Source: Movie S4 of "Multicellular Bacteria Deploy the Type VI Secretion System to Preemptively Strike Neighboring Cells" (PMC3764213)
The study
Proteus mirabilis cells elongate and swarm in groups over agar. The authors study how swarms of different strains interact when they meet, using transposon mutants, competition assays and live microscopy, and ask about the role of the type VI secretion system (T6SS), a contractile device that injects proteins into neighbouring cells on contact.

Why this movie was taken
It films the boundary between two opposing swarms directly on swarm agar. One is wild-type HI4320 expressing VipA::sfGFP (green), a fusion to the T6SS sheath protein, induced by 10 mM L-arabinose in the plate; bright spots are read as sheath assembly. The other is 9C1, an otherwise isogenic HI4320 mutant with a transposon in gene PMI0756, expressing dsRED (red). A companion movie pairs two HI4320 swarms. Layout: top left, merged fluorescence; top right, brightfield; bottom left, green channel; bottom right, red channel, with the clock. The clock runs from 00:00 to 15:53 (probably min:s) over 98 frames. No scale is given.

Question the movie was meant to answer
When the two swarms meet, where do cells of each strain go relative to the boundary?

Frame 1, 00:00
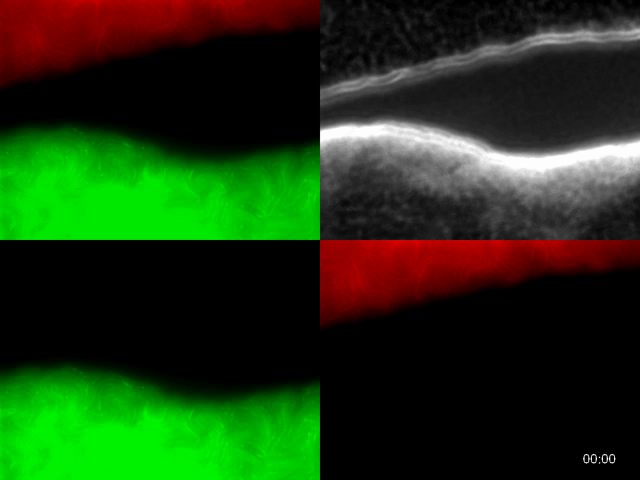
Two populations of *Proteus mirabilis* are about to meet on agar. In swarms, elongated, densely flagellated cells align side by side into rafts and move together through a thin film of fluid they draw from the agar. Wild-type HI4320 carries VipA::sfGFP, the T6SS sheath subunit. In T6SS generally, the sheath assembles around an inner tube and contracts to drive that tube, with its effectors, into a touching neighbour, and kin survive if they carry the matching immunity proteins. 9C1 differs by one insertion, in PMI0756, and its dsRED only marks where its cells are. Pairing them asks whether this single disruption is enough to change how the swarms treat each other, and which strain, if either, crosses the boundary.

At 00:00 the swarms are still separate: cell-free agar lies between them, tapering toward one end, where contact will probably come first. Neither label appears in the other's territory, so contact-dependent injection between them cannot have begun here. Faint curved streaks in both swarms suggest aligned, swirling rafts. VipA signal is mostly diffuse and strongest behind the front, probably because cells are stacked more thickly there. That glow shows sheath protein is present, but individual assembled sheaths cannot be made out, so it does not report firing.

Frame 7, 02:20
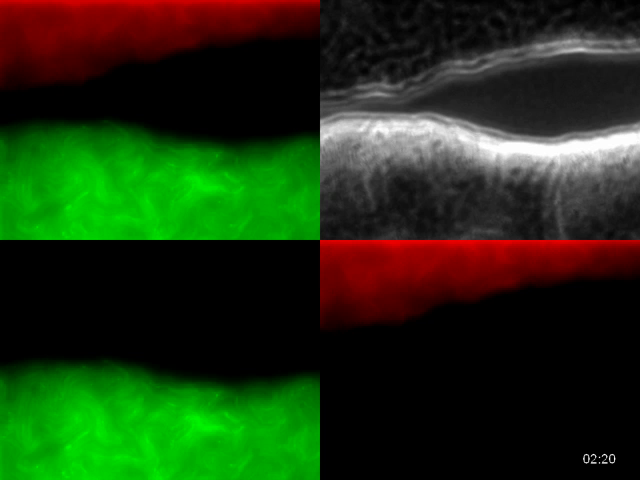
Both swarms are creeping toward each other, and the cell-free strip between them is narrowing from its tapered end. The wild-type front has pushed forward most visibly in its recessed stretch, while parts of the 9C1 front have bulged outward. This advance is slow compared with the streaks inside the wild-type swarm, which rearrange from one moment to the next. Rafts probably circulate behind the edge, and the front moves only as they press on it and fluid wets fresh agar.

At the narrow end, the brightfield rims nearly touch while the labelled masses remain apart. The rims are probably fluid or a very thin layer of cells preceding the bulk. Neither label has crossed, so there is still no evidence of contact between strains.

The dense VipA glow behind the front has faded, which could mean cells spreading out, bleaching or refocusing. Short bright streaks now stand out, but the sharper focus prevents reading them as new sheath assembly.

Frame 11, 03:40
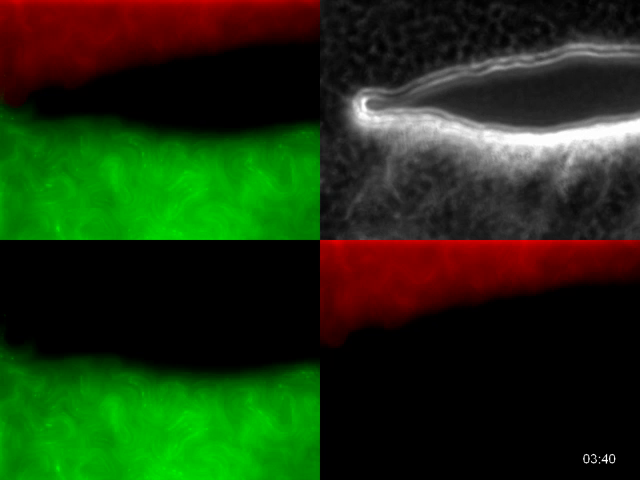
The swarms have made first contact. At the narrow end their leading rims touched around 03:00, and the join has since zipped along the gap, leaving a rounded, bright-edged tip. The tip travels faster than either front advances, so surface tension probably pulls the two fluid films together once they touch. Behind it, brightfield shows no line or cell-free strip between the strains.

The labelled cells follow the rims, which fits a film of fluid or sparse cells leading each swarm. Once the rims fuse, 9C1 bulges into the closed stretch and wild-type cells spread up to meet it, their VipA signal fainter there than in the main swarm, probably because the layer is thin. Cells can now touch, so T6SS injection becomes possible, but no bright sheath spots gather at the junction. A trace of VipA signal may lie just beyond the 9C1 front, too faint to call a crossing, and dsRED does not extend into the main wild-type swarm.

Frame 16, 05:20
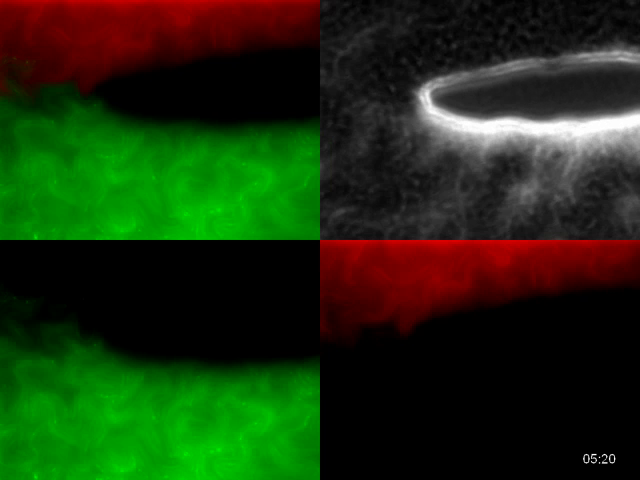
Wild-type cells are now entering 9C1 territory where the swarms have fused. A narrow curl of VipA signal reached up there around 04:00 and thinned again, but from 04:40 broader wisps pushed in, and by 05:20 a faint, patchy cloud overlaps the dsRED region. That supports the earlier trace as the start of a crossing. The wisps look like rafts swirling across the join, although overlap alone cannot tell mixing from one layer sliding over another.

So far the traffic looks one-sided. The 9C1 edge has become ragged, with a small point bulging in behind the moving tip, but dsRED does not extend into the main wild-type swarm. T6SS attack could hold 9C1 back, but stronger local wild-type flow would look the same this early. Bright VipA spots remain scattered through the wild-type swarm rather than gathered at the junction, and dsRED shows no clear loss that would indicate killing.

The gap keeps zipping shut, lengthening the stretch where cells can touch.

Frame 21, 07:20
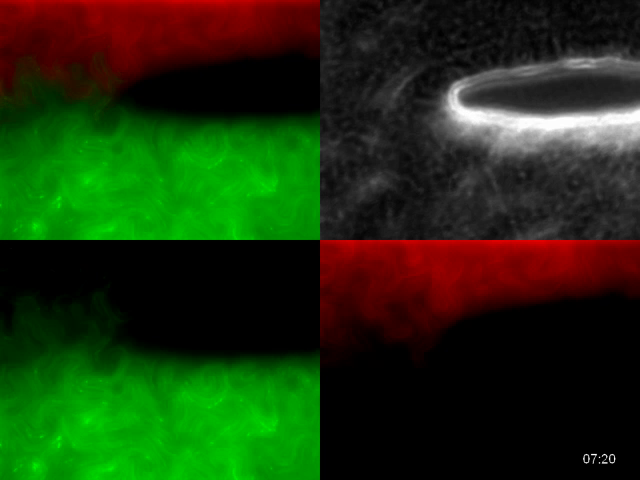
Wild-type and 9C1 cells are now interleaving across a broader part of the fused stretch. Wild-type incursions come in pulses: a plume of VipA signal rises into 9C1 territory around 06:20, partly falls back, and is followed by new curls nearer the moving tip. By 07:20 they form a wide, faint cloud. Such surges and retreats fit rafts carried by swirling flow better than slow, steady spreading.

The 9C1 edge is changing too. Its dsRED has become mottled where wild-type cells entered, and thin wisps now reach down to the dense wild-type margin near the tip, so traffic is less strictly one-sided than it was. Still, dsRED does not penetrate the main wild-type swarm. The local dimming could be 9C1 cells displaced or thinned as readily as killed.

The brightest VipA spots lie deep in the wild-type swarm, away from 9C1, so they do not indicate sheath assembly triggered by meeting it. The gap continues to zip shut.

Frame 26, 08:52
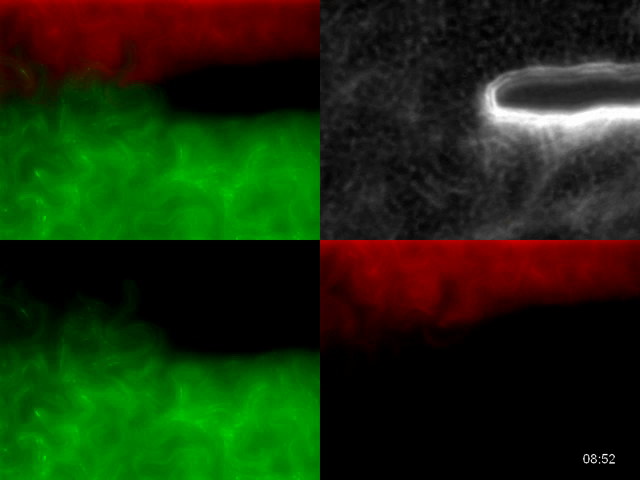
Wild-type cells are now moving into the join as a mass as well as in wisps. From about 07:40 a denser lobe of VipA signal swells behind the moving tip, and by 08:52 it fills much of what was faint, mixed ground, so the boundary there has shifted toward 9C1. Brightfield streaks running up to the wild-type rim suggest aligned rafts feeding this stretch.

9C1 gives way unevenly. Its wisps keep reaching toward wild-type until about 08:20, when a small dsRED patch lies cut off in the wild-type margin, then thin out; none enters the main wild-type swarm. At 08:52 a curl of VipA signal sits about where dsRED has a dark notch, which suggests rafts displacing 9C1 cells locally rather than simply sliding over them. Killing is not needed to explain it.

A few isolated bright VipA points and streaks lie among 9C1 cells, some ahead of the mass, from about 07:40 and brightest from 08:20 to 08:52, so some wild-type cells probably travel singly or in small groups. The bright marks could be sheaths assembling on contact, but their curved, streak-like form also fits in-focus cells carried in rafts.

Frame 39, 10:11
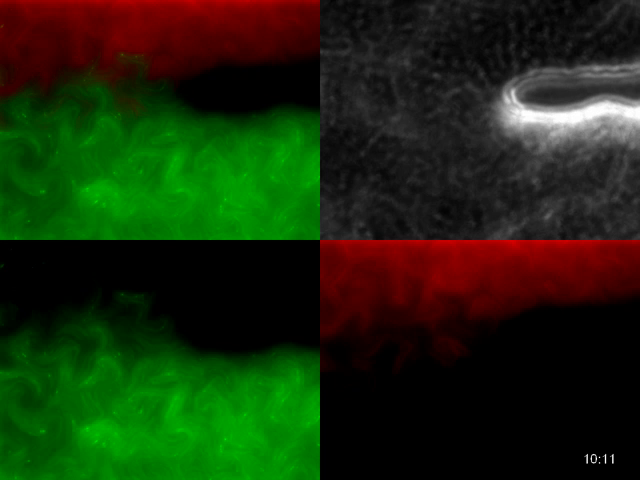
9C1 cells now push back, so the wild-type advance was a surge in a two-way exchange rather than a lasting takeover. Beside the dark notch, a bright dsRED tongue already points toward wild-type at 09:02, as the VipA curl in the notch thins; by about 09:12 to 09:17 curl and notch are almost gone, so that displacement was local and brief. By 10:01 to 10:11 several 9C1 tongues reach into the wild-type lobe, where a small dsRED patch sits amid VipA signal, and for a moment dsRED extends farther past the middle of the join than VipA does. 9C1 still stays out of the deeper wild-type swarm.

Wild-type incursion pulses again: faint filaments rise at 09:33 to 09:43, then a hooked plume enters 9C1 territory near the tip at 10:01 and persists at 10:11. Interlocking curls in both strains suggest rafts stirred by shared turbulent flow.

Fine bright VipA spots line the plume among 9C1 cells, so sheath assembly on contact is possible. However, the image sharpened as they appeared, and similar spots dot the wild-type interior. Persisting dsRED tongues argue against rapid, wholesale killing of 9C1. The gap zips on slowly.

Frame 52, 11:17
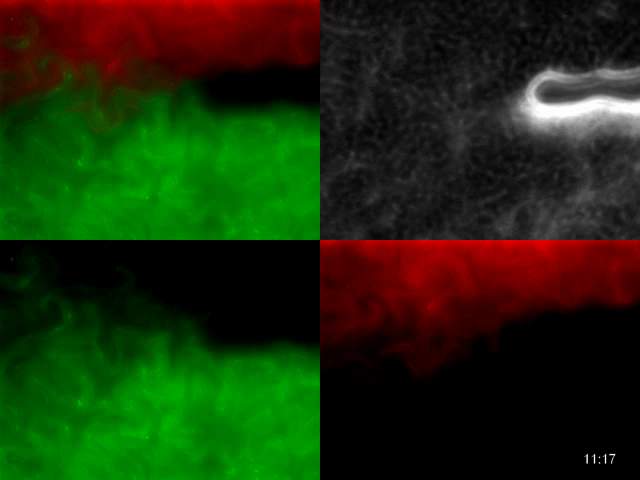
Wild-type cells now travel deep into 9C1 territory along the older part of the join, away from the closing tip. The hooked plume near the tip fades, while a new column rises from the wild-type swarm by about 10:27, curls over by 10:42 and stretches farther by 10:57. By 11:17 it has broken into thin curls and a patch nearly cut off from its source, as expected if swirling rafts stretch and fold a stream of cells.

From about 10:42 a dark lane in dsRED follows this stream, so wild-type cells probably push 9C1 aside at first. The lane then becomes mottled, which fits remixing better than a lasting cleared zone.

9C1 also advances. At 10:42 a dsRED tongue runs toward wild-type right beside the rising column, as if the two strains slide past each other in opposite streams; by 10:57 it is drawn out into a ragged strip in the wild-type margin, and by 11:17 a pointed tongue has formed. These reach only about two thirds as far as the faintest wild-type wisps do the other way, though that alone does not show killing. VipA spots dot both the curls and the wild-type interior, with no clear enrichment at contact.

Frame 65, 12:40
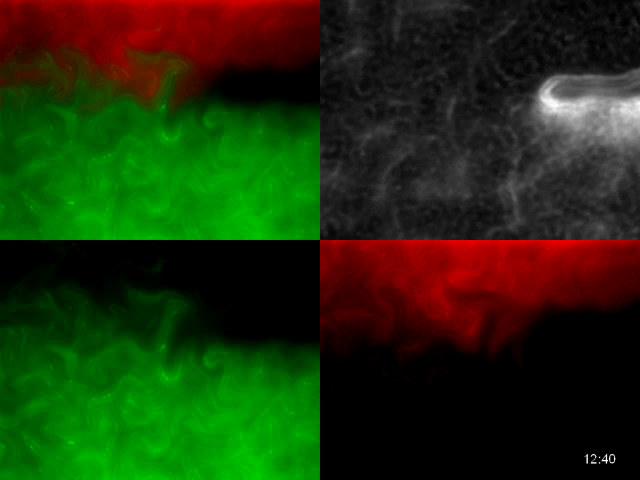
Wild-type and 9C1 rafts are now folding around each other near the closing tip, the clearest sign yet of mixing by paired, opposing flows. The isolated VipA patch deep in 9C1 territory is lost by about 11:44. Fresh wisps then rise along the join, and hooks at 12:20 give way to a mushroom-shaped plume by 12:40. Dark lanes in dsRED match its stalk and cap, so wild-type cells locally displace 9C1 there, while a bright 9C1 tongue pushes down alongside.

9C1 sends several tongues into the wild-type margin, and they last longer than a flicker. One is swept along the join, pinched off by about 11:59 and gone by 12:04. Another, farther from the tip, holds from about 11:54 to 12:25, shrinks to a thread by 12:30 and is barely detectable by 12:40. Around 12:04 to 12:20 dsRED extends about as far past the middle of the join as VipA does. Dilution by swirling could explain the later loss without killing.

A bright VipA arc lies below the plume, but similar curls inside the wild-type swarm suggest bent, aligned rafts rather than contact-triggered sheaths. Behind the wild-type rim, brightfield texture broadens and streams inward, probably cells crowding or thickening at the edge. The gap closes only slightly.

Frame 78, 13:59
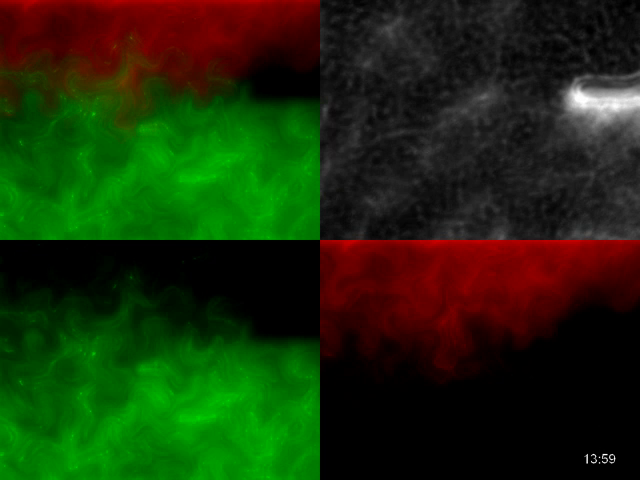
Wild-type and 9C1 rafts keep exchanging ground, and 9C1 now makes one of its broadest pushes into the wild-type margin. The wild-type plume first lengthens into a column at 12:50 to 13:00, matched by a dark lane in dsRED, then thins at 13:10 and bends by 13:15. By 13:39 it has dispersed into faint wisps and isolated bright spots within 9C1 territory, as expected if swirling flow stretches and dilutes a stream.

Beside it, a narrow 9C1 tongue widens from 13:10 into a mottled lobe that persists to 13:59, where VipA signal is patchy. So 9C1's entry is not always fleeting, though it still stops short of the deeper wild-type swarm. By 13:59 a new, thin VipA column with bright points near its top stands over this lobe, so both strains are crossing at the same place.

dsRED dims from about 12:50 to 13:39 even far from the join, so bleaching or refocusing explains it better than contact killing. VipA spots look sharper at 13:39, both among 9C1 cells and deep in the wild-type swarm, so they do not show contact-triggered sheath assembly. The gap zips on, and small curls of both strains already interlock behind the tip.

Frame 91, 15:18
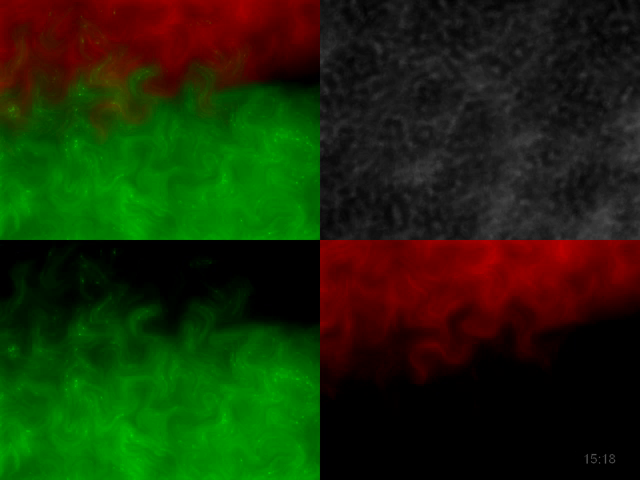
The two fluid films have now joined across the whole visible front, so wild-type and 9C1 cells can meet all along it. The gap barely shortened until about 14:29, then closed about five times faster, and its bright rim is gone by 15:18. In the newest stretch, a faint dsRED fringe now nearly meets a fairly smooth wild-type margin, so mixing there still lags behind the joining of the films.

Farther back, 9C1's broad lobe is folded flat by 14:24 and drawn into a narrow hook by 14:34. The hook persists to 14:59, and by 15:18 a sinuous 9C1 tongue interlocks with a VipA hook. Its survival fits stretching and folding better than rapid killing. The VipA column above the lobe tilts by 14:29, bends into a hook by 14:49 and frays, and a new plume rises nearer the recent join.

Up to 14:59 the bulk exchange is close to even: where each strain is moderately dense, both reach similar distances past the middle of the join. Only sparse wild-type wisps and isolated spots go clearly deeper, while 9C1 keeps to the wild-type margin. VipA spots sharpen by 15:18 in the wild-type interior as well as among 9C1, so a focus change could explain them; they do not show contact-triggered sheath assembly.

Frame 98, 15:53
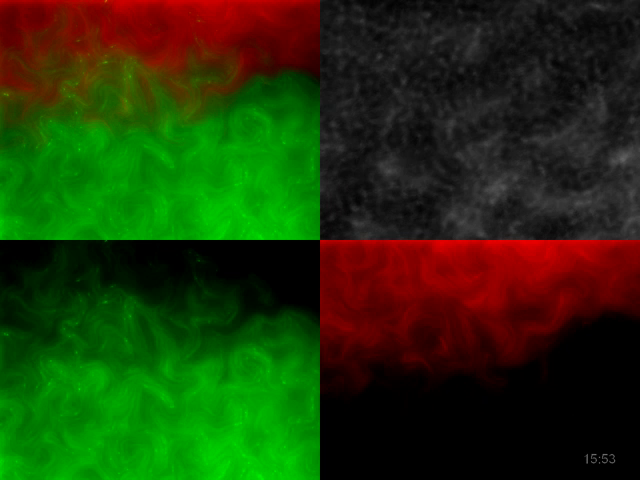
Wild-type and 9C1 cells are now folded into a broad mixed band along the older part of the join. The VipA hook and sinuous 9C1 tongue of 15:18 stay recognisable to about 15:33, then bend and shred; by 15:53 fine streaks of both strains overlap there, as expected when swirling rafts repeatedly stretch one population into the other.

In the newest stretch, the wild-type margin swells from about 15:28 and curls into a small vortex just behind its edge by 15:43 to 15:53. It meets 9C1 along a fairly smooth interface, so mixing there still lags.

The asymmetry now widens: the faintest wild-type wisps and spots reach across all the 9C1 territory in view over the older join, roughly twice as far as 9C1 reaches the other way, and 9C1 has gained little ground. Wild-type attack on a vulnerable 9C1 could contribute, but so could stronger wild-type flow. Bright VipA spots dot the mixed band and lie among 9C1 cells, with others still in the interior, where diffuse glow may mask some. Sheath assembly among 9C1 cells is therefore plausible. dsRED shows no wholesale loss, although both signals brighten over most of the field around 15:23 to 15:28, probably an imaging change, so killing remains unproven here.

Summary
Swarming *P. mirabilis* cells travel as aligned rafts in a thin fluid film. At 00:00, cell-free agar separated wild-type from 9C1. Their rims touched around 03:00, and the gap then zipped shut along the front, closing across the view by 15:18, probably helped by surface tension.

Wild-type cells entered 9C1 territory from about 04:00, clearly by 05:20, in pulses that surged, curled and thinned. From about 09:02, 9C1 sent tongues back, which by 10:11 reached the wild-type margin. Interlocking curls, opposing streams at 10:42, a mushroom-shaped plume at 12:40 and matching dark lanes in dsRED suggest that swirling flows carried, displaced and folded both populations together. By 15:53 they shared a broad mixed band, while the newest contact stayed fairly smooth.

T6SS injection needs contact, so mixing multiplies the chances for it. Other work shows that 9C1's insertion lies in *pefE*, an immunity gene for a T6SS effector operon, and that HI4320 kills 9C1 strongly in competition (PMC5714391). In this movie, VipA spots appeared among 9C1 cells but also deep in the wild-type swarm, and dsRED showed no wholesale loss, so neither contact-triggered firing nor killing was demonstrated.

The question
Both strains cross the boundary, wild-type farther. Wild-type entry shows at 05:20, 10:11, 12:40 and 15:53; 9C1 tongues show at 10:11, 12:20, 13:59 and 15:18. From 08:40 to 14:59 the faintest wild-type signal reached on average only about 1.2 to 1.4 times as far past the middle of the join as 9C1 did, and by 14:59 the denser parts of each strain had exchanged ground about equally. At 15:18 to 15:53 wild-type reached nearly twice as far. 9C1 gained little depth after about 12:00, and dsRED stays dark over the deeper wild-type swarm throughout.

In the companion movie of two HI4320 swarms, the two labels reach nearly equal distances, and dsRED-labelled HI4320 goes about one and a half times as deep as 9C1 does here. That argues against a simple effect of the labels and fits 9C1 being held back. Limits remain: these are single encounters, the companion's time since contact is unknown, the boundary itself shifts, and the displayed dsRED is cut off at black, so sparse 9C1 cells could go undetected. The movie answers where cells go; it leaves T6SS attack and stronger wild-type flow as possible causes.

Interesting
1. The fluid films join before the populations mix: the gap zips shut, yet the newest contact remains smooth at 15:53. Film fusion may set when strains can touch, and swirling how much they do. I am fairly confident of the lag. Tracer beads and changes in agar wetness could test it.

2. Dark lanes where the other strain enters look like killing but need not be. Fine VipA and dsRED patterns exclude each other in the companion kin pairing too, at a similar strength, so rafts displacing one another are enough. I am fairly confident. Single-cell tracking with a membrane-damage dye, against a T6SS-defective wild-type, could separate death from displacement.

3. 9C1 tongues survive for tens of seconds among wild-type cells. Killing may be slow or leave dsRED intact, or fresh cells may replenish tongues. In another *P. mirabilis* recognition system, Ids, the signal passes during swarming but the response waits until cells stop moving (PMC6682164); whether the Pef effectors behave similarly is a guess. Following the join for hours, past the end of swarming, would test it.

4. The fronts differ before contact: at 00:00 the wild-type rim is broader and brighter in brightfield. Wild-type may be thicker and push harder, giving asymmetry without T6SS, though optics or swarm age could contribute. Height measurements, flow tracking and swapped labels would help.

